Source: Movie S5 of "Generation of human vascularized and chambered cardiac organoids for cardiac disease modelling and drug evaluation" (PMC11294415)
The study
The authors build organoids by surrounding vascular spheres derived from human induced pluripotent stem cells (hiPSCs) with hiPSC-derived cardiomyocytes, and test them as models for cardiac injury and drug evaluation.

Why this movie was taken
It belongs to a comparison of control, cryoinjured, and cryoinjured plus captopril organoids. Cryoinjury was made at day 25 by touching the organoid for 3 s with a needle precooled in liquid nitrogen; captopril (20 mM) was then added to the medium and recording was at day 28. Green is consistent with the calcium indicator Fluo-4 AM (brighter when calcium rises), imaged by fluorescence microscopy in Tyrode's solution. Single panel, one organoid. Frame interval, duration and scale are not stated.

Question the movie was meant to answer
How does the calcium signal change over time in this organoid, and how does its timing compare between regions?

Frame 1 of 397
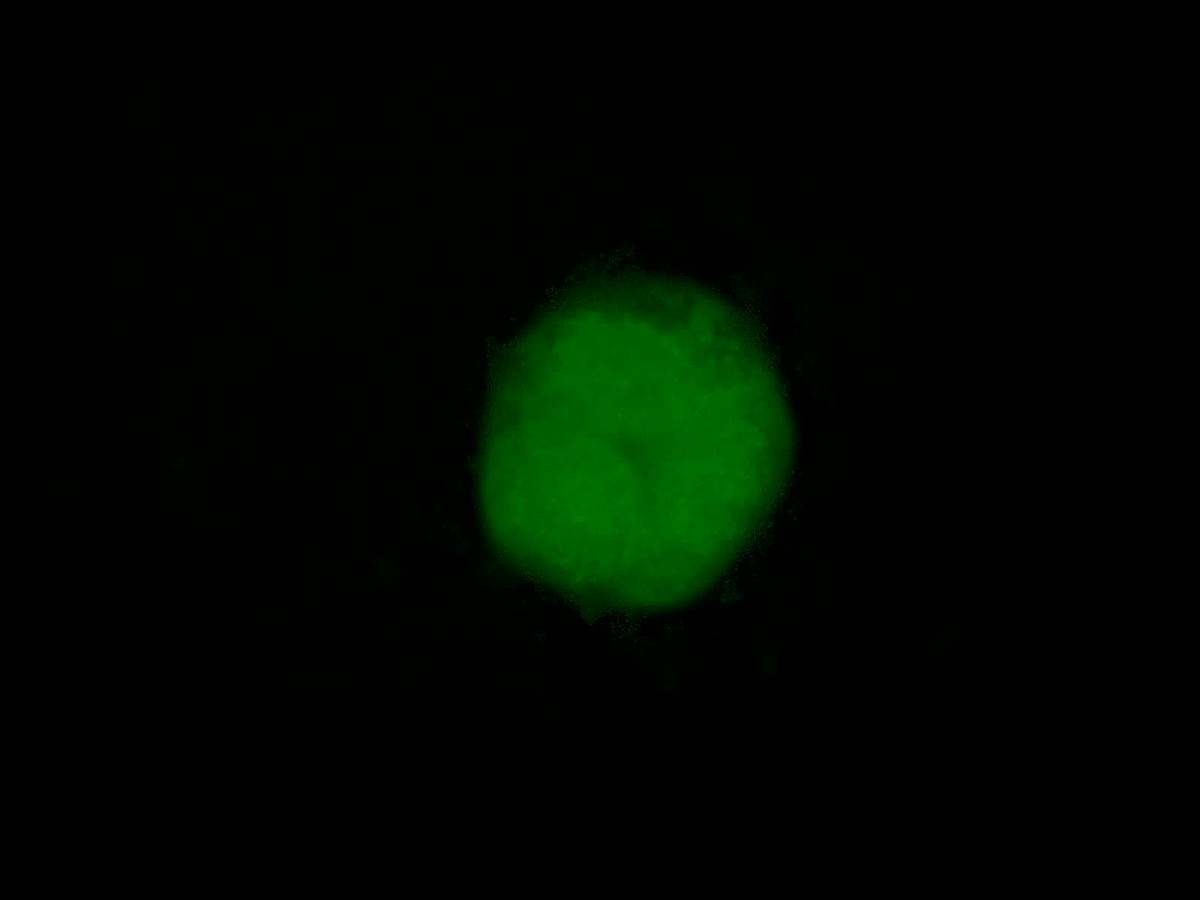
The organoid is a ball of hiPSC-derived cardiomyocytes built around a vascular sphere, and its beating depends on calcium cycling inside each muscle cell. In cardiomyocytes generally, an action potential opens L-type channels, the entering calcium triggers ryanodine receptors to release more from the sarcoplasmic reticulum, and SERCA and the sodium-calcium exchanger then clear it so the cell relaxes. Gap junctions pass the excitation between neighbours, so well-coupled tissue should brighten nearly together, whereas killed or poorly coupled tissue would stay dim, lag or block the wave. The recording tests this coupling, probably three days after a cryoinjury treated with captopril, an ACE inhibitor, although the movie's identity is not certain.

In this frame the cells hold a moderate, fairly even Fluo-4 signal across most of the organoid, so dye-loaded tissue extends nearly to the margin. One frame cannot show whether this is resting calcium or part of a transient. A dim wedge near the centre and a dim patch along one edge may be a fold, thinner or poorly loaded tissue, vascular core, or cell loss from injury; since widefield fluorescence sums light through depth, neither can be called the wound. Whether those regions rise with their neighbours will be more informative.

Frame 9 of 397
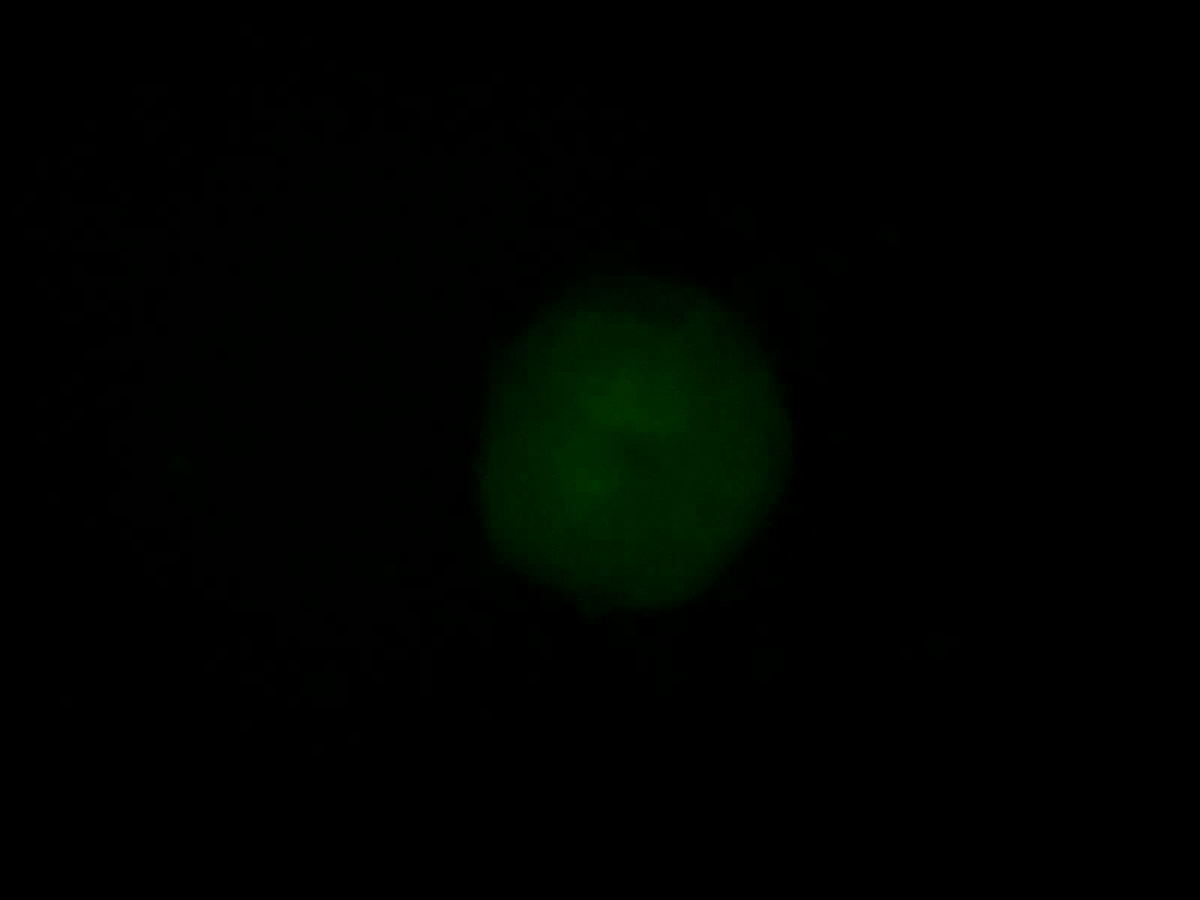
The cardiomyocytes are clearing calcium from their cytosol, so frame 1 most likely caught the organoid during the falling phase of a transient, not at rest. Fluo-4 signal drops steadily from frame 1 to frame 9 across nearly the whole organoid, with no front sweeping over it. This fits tissue activated almost together, though a shared decay is weaker evidence of coupling than a shared upstroke. In cardiomyocytes generally, SERCA does much of this clearing, with help from the sodium-calcium exchanger. Bleaching or an illumination change could also dim everything; a rebound would argue against steady bleaching.

The fall is not quite even: two inner patches beside the central dim wedge were no brighter than the periphery at first, but now stand out. Cells there probably clear calcium more slowly or hold a higher baseline, perhaps from stress, although thicker tissue could add constant background. The wedge dims with its neighbours, but scattered light from them could explain that.

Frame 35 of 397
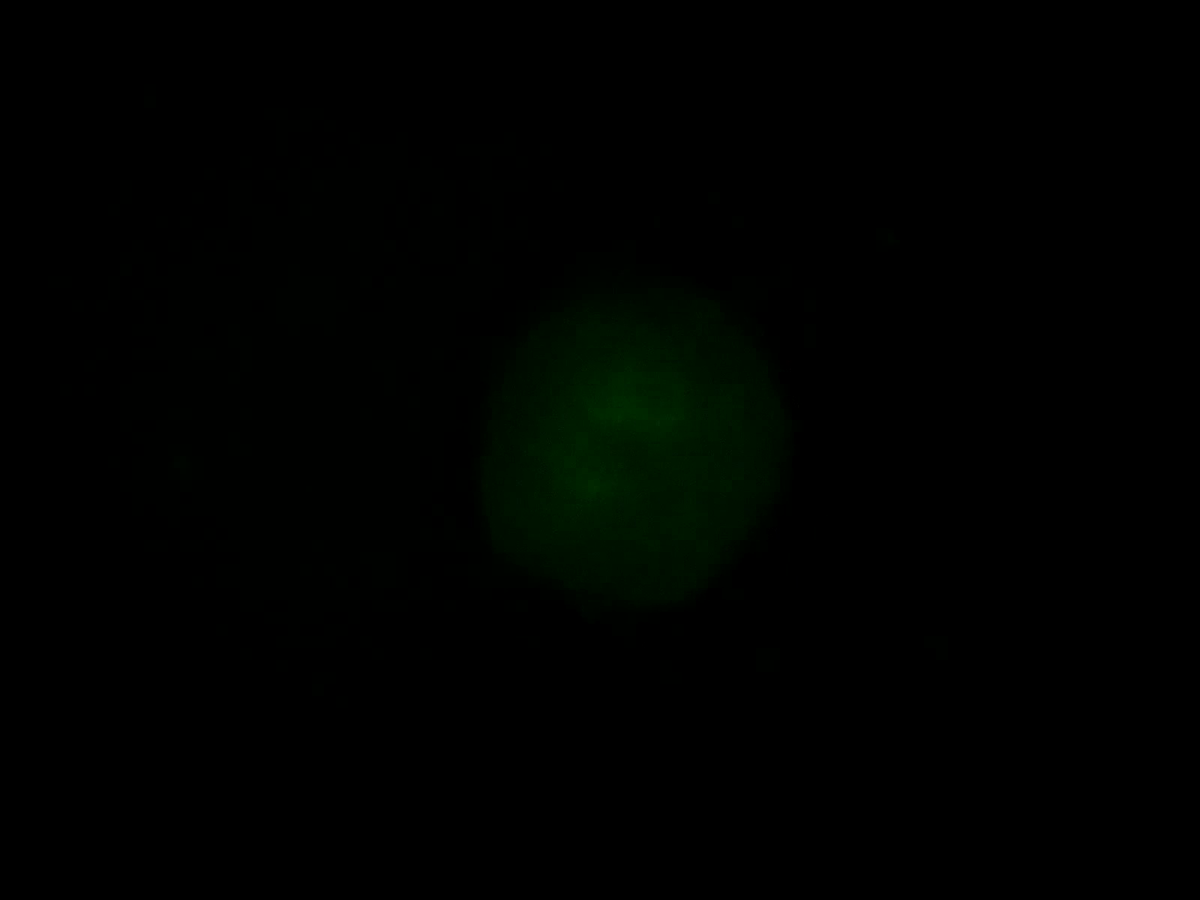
The cardiomyocytes finish clearing calcium, reach a diastolic low, and then appear to start another release. Fluo-4 signal falls quickly until about frame 18, flattens between frames 22 and 31, then rises modestly by frame 35. That slowing decline is what falling calcium would produce as SERCA and the exchanger run down their substrate, and the rebound argues against steady bleaching.

The early rise reaches the whole organoid but not equally. Tissue beyond the central wedge has gained about a third over its diastolic level, while the margin on the far side of the inner patches has gained only about 15%. Excitation may therefore reach the tissue beyond the wedge slightly first and spread across, probably through gap junctions, in much less than a few frames. One faint frame cannot prove that order, because a steeper response there would look the same.

The two inner patches stay brightest even at the low point. This weakens slow clearance as the main explanation and favours a constant offset, from thicker tissue, heavier dye loading or higher resting calcium, which Fluo-4 intensity alone cannot separate.

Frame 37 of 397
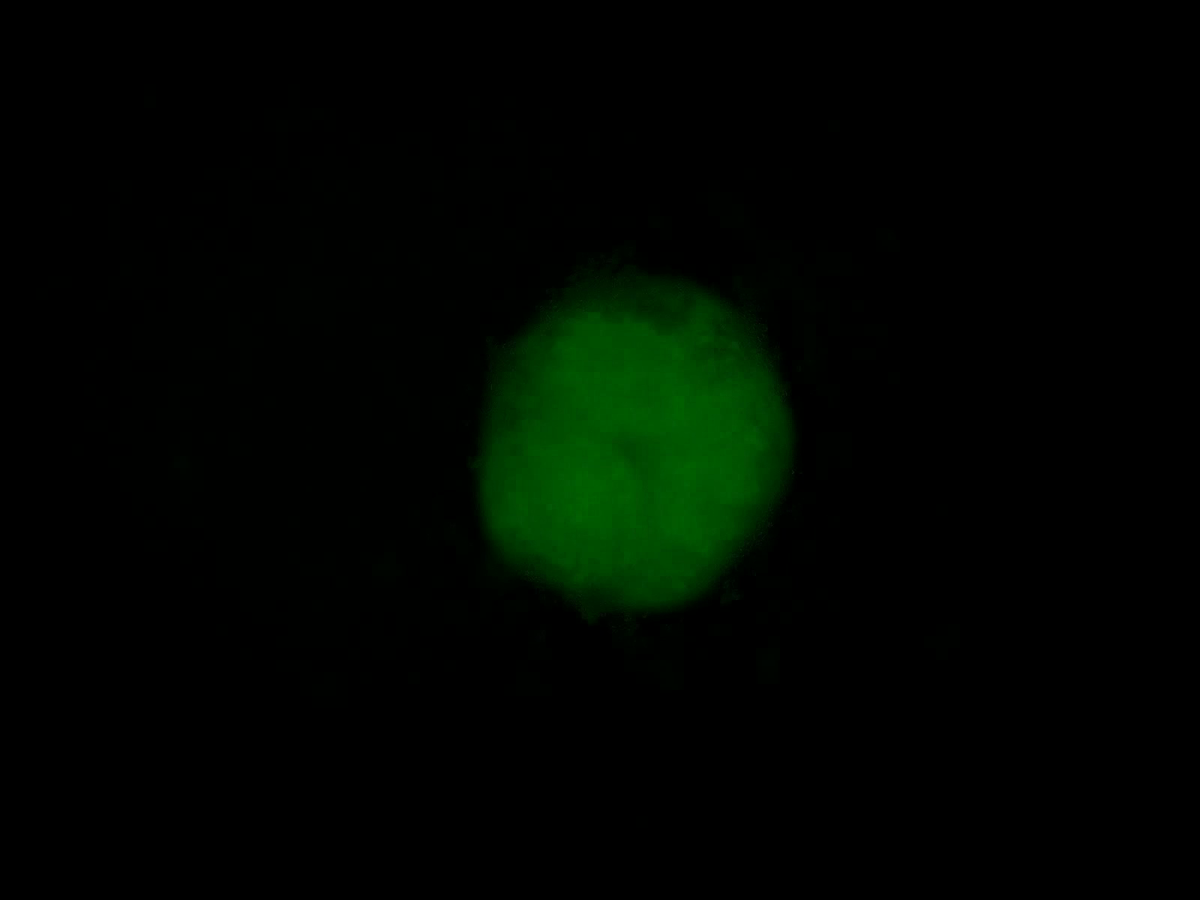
The cardiomyocytes release calcium in a steep systolic upstroke: Fluo-4 signal jumps across the whole organoid by frame 36 and climbs further by frame 37, whereas the preceding fall took about ten frames to lose most of its height. This asymmetry is expected when clustered ryanodine receptors empty the sarcoplasmic reticulum faster than pumps can refill it. The pattern also changes, as tissue beyond the central wedge catches up with the inner patches, which a simple change in illumination would not produce.

Opposite sides rise within the same frame, so excitation probably spreads through well-coupled tissue within about one frame. The central wedge and the dim edge patch stay dimmer but are not silent: the wedge rises about fourfold and the edge patch about fivefold over diastole, as large a relative gain as most of the organoid. That points to thin, folded or poorly loaded tissue that still cycles, rather than to unresponsive cells, although scattered light contributes.

The inner patches gain about as much signal as most of the organoid and keep their lead over tissue on their outer side. A roughly constant offset therefore remains a fair explanation, with an especially large rise beyond the wedge.

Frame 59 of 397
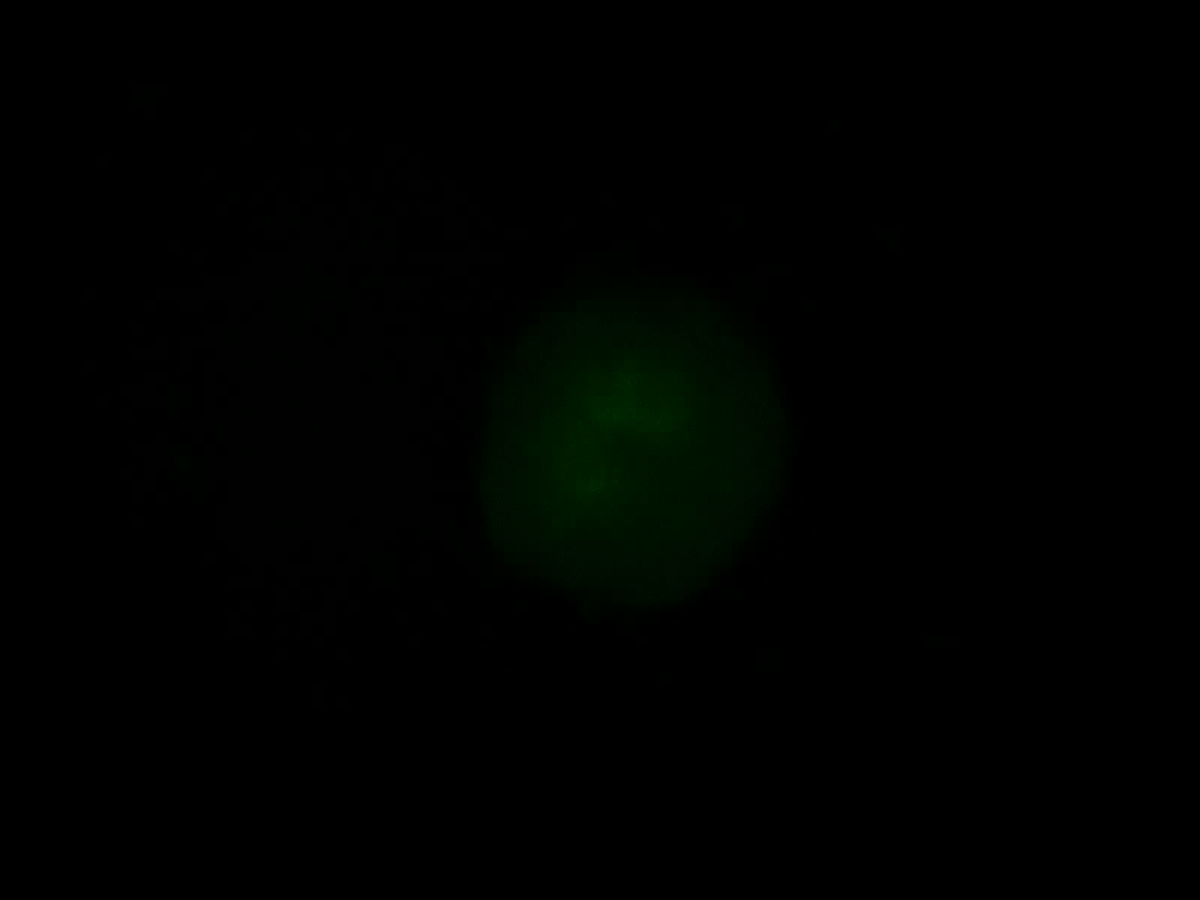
The cardiomyocytes complete a full calcium transient: release peaks near frames 39 to 40, then removal overtakes it and the tissue relaxes back toward diastole. The video repeats one image across frames 39 to 41, so the crest itself is hidden. Fluo-4 signal loses most of its height by about frame 52 and then creeps down through frame 59, as expected when SERCA and the exchanger work fast on high calcium and slow as it runs low. Most of this fall takes roughly ten to twelve frames against four or five for the rise.

Opposite sides dim together with no visible lagging sector, which fits coordinated activation but does not prove it. The central wedge stays modestly dimmer even at the highest signal shown, so its lower brightness is not simply a delay.

The same two inner patches stand out again from about frame 48, making them a fixed regional property. Cells there probably add an ordinary rise to a raised baseline, perhaps because non-beating vascular cells contribute steady signal.

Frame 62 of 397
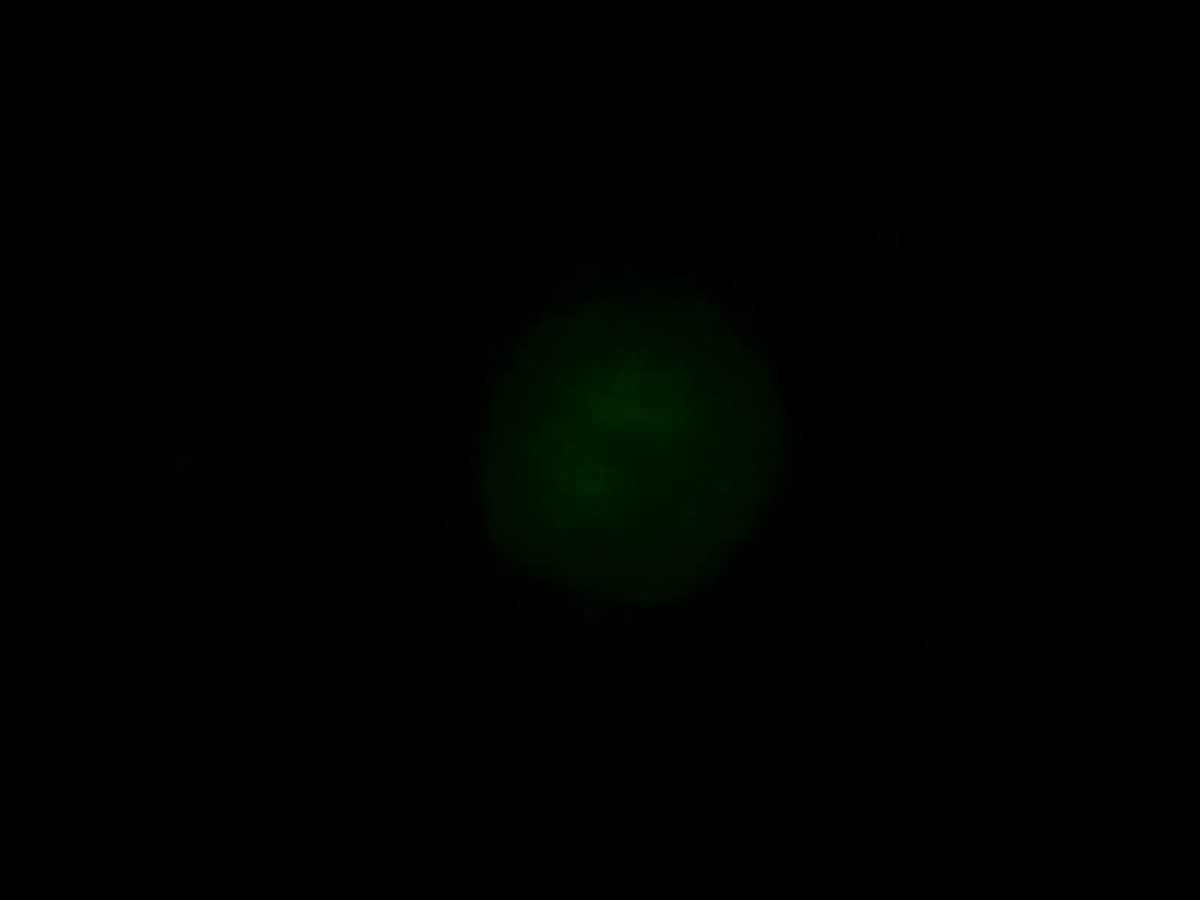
The cardiomyocytes stay in late relaxation, close to diastole: Fluo-4 signal is almost unchanged across the organoid, dimming by only about 3% by frame 62. The video repeats a single image across frames 59 to 61, so the apparent standstill is partly artificial and frame 62 is the only new sample. Calcium removal probably still slightly exceeds entry and leak, with SERCA and the exchanger having cleared most of the last release.

No region starts a new rise, and no local flash appears in the inner patches or beside the central wedge. That gives no sign of a sector firing out of step during this pause, although small calcium sparks or weak waves would be lost at this brightness. In immature hiPSC-derived cardiomyocytes generally, such a pause is when the membrane drifts slowly toward threshold, partly through pacemaker current and the exchanger's inward current, so the next beat may be building unseen here. The inner patches remain brightest, as in the earlier low phase.

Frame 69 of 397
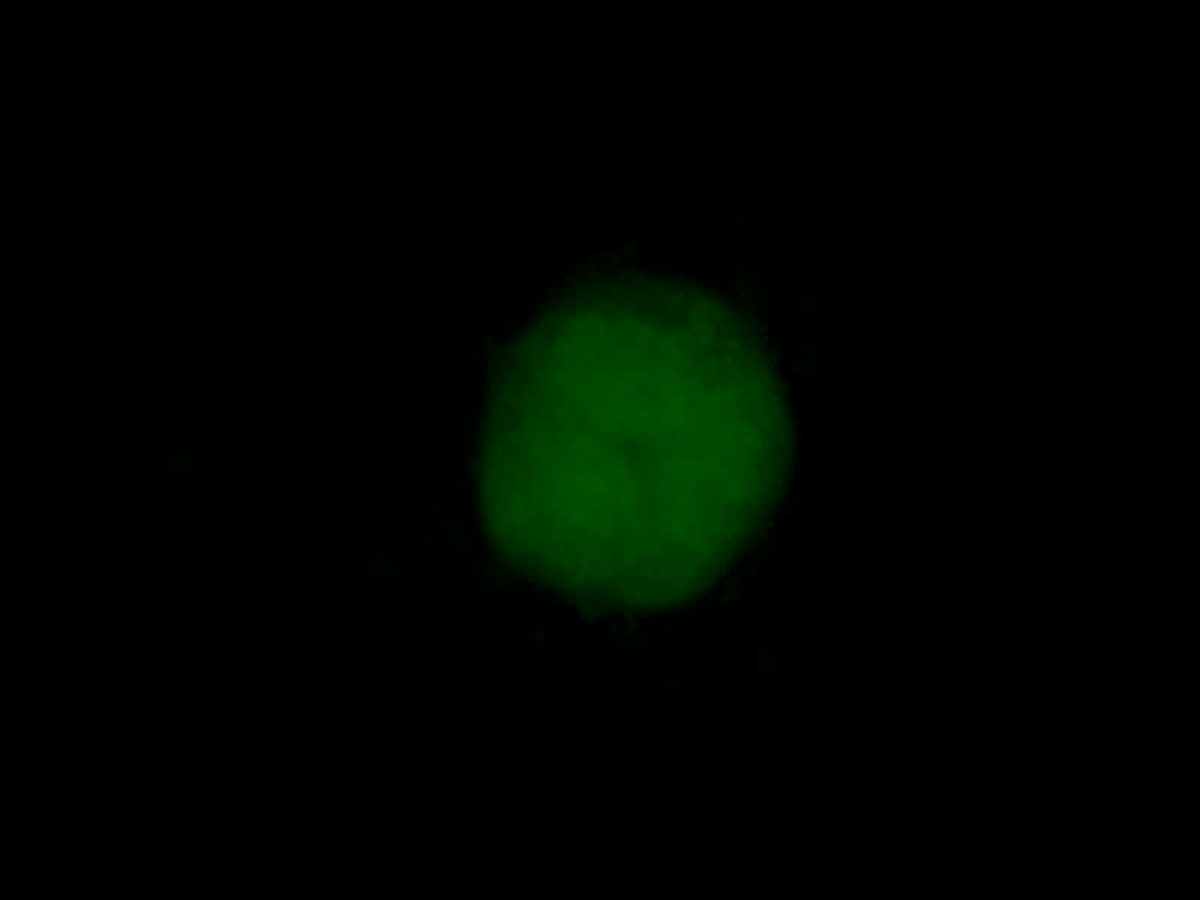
The cardiomyocytes end diastole with a second organoid-wide release: Fluo-4 signal stays low through frame 68, then jumps everywhere in frame 69. The file skips ahead by about two frame times here, as it does at every frame number ending in nine, so this step spans about three frame intervals. The missing foot and the apparent one-frame jump are therefore not evidence of very fast conduction. The true onset probably falls near frame 70. Opposite margins have both brightened, which fits coupled tissue but does not time the spread.

Tissue beyond the central wedge, much dimmer than the inner patches in diastole, now almost matches them, so those cells respond most strongly. The inner patches rise about as much as tissue on their outer side, supporting an ordinary rise on a raised baseline. Only a small core and a faint strip remain somewhat dim within the wedge, consistent with a fold or thin tissue.

Onsets are about 35 frames apart, whereas the earlier peaks were about 40 apart, since frame 1 was just past its crest. Beating may therefore be somewhat irregular, but more cycles are needed.

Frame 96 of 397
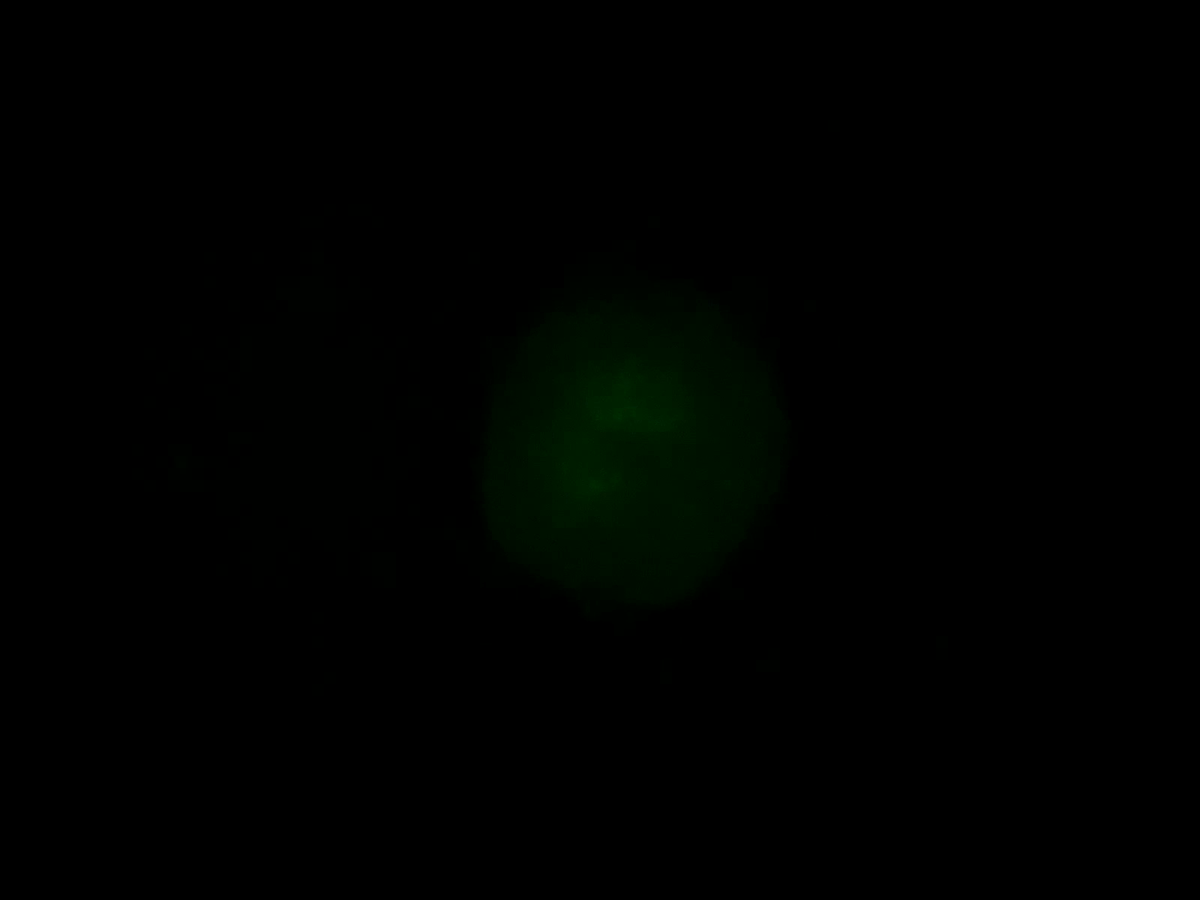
The cardiomyocytes complete another full calcium cycle: release continues past frame 69 to a peak near frame 74, then removal takes over and the tissue returns toward diastole. Fluo-4 signal loses most of its height by frame 83, slows by frame 87 and is nearly flat from frame 91 to 96. This repeats the earlier ten-frame fall, so release and clearance look similar from beat to beat, presumably through SERCA and the exchanger.

Opposite sides dim together, with no sector left behind, so neither delayed activation nor slow removal is evident regionally. At the peak, a narrow slit within the central wedge stays only modestly dimmer than the bright tissue on both sides, favouring a fold, gap or thin strip over a broad zone of dead cells. The inner patches stand out again only as their neighbours empty.

Peaks near frames 39 to 40 and 74 match the 35-frame onset interval, and no new release has begun by frame 96, so possible irregularity rests only on the longer first interval.

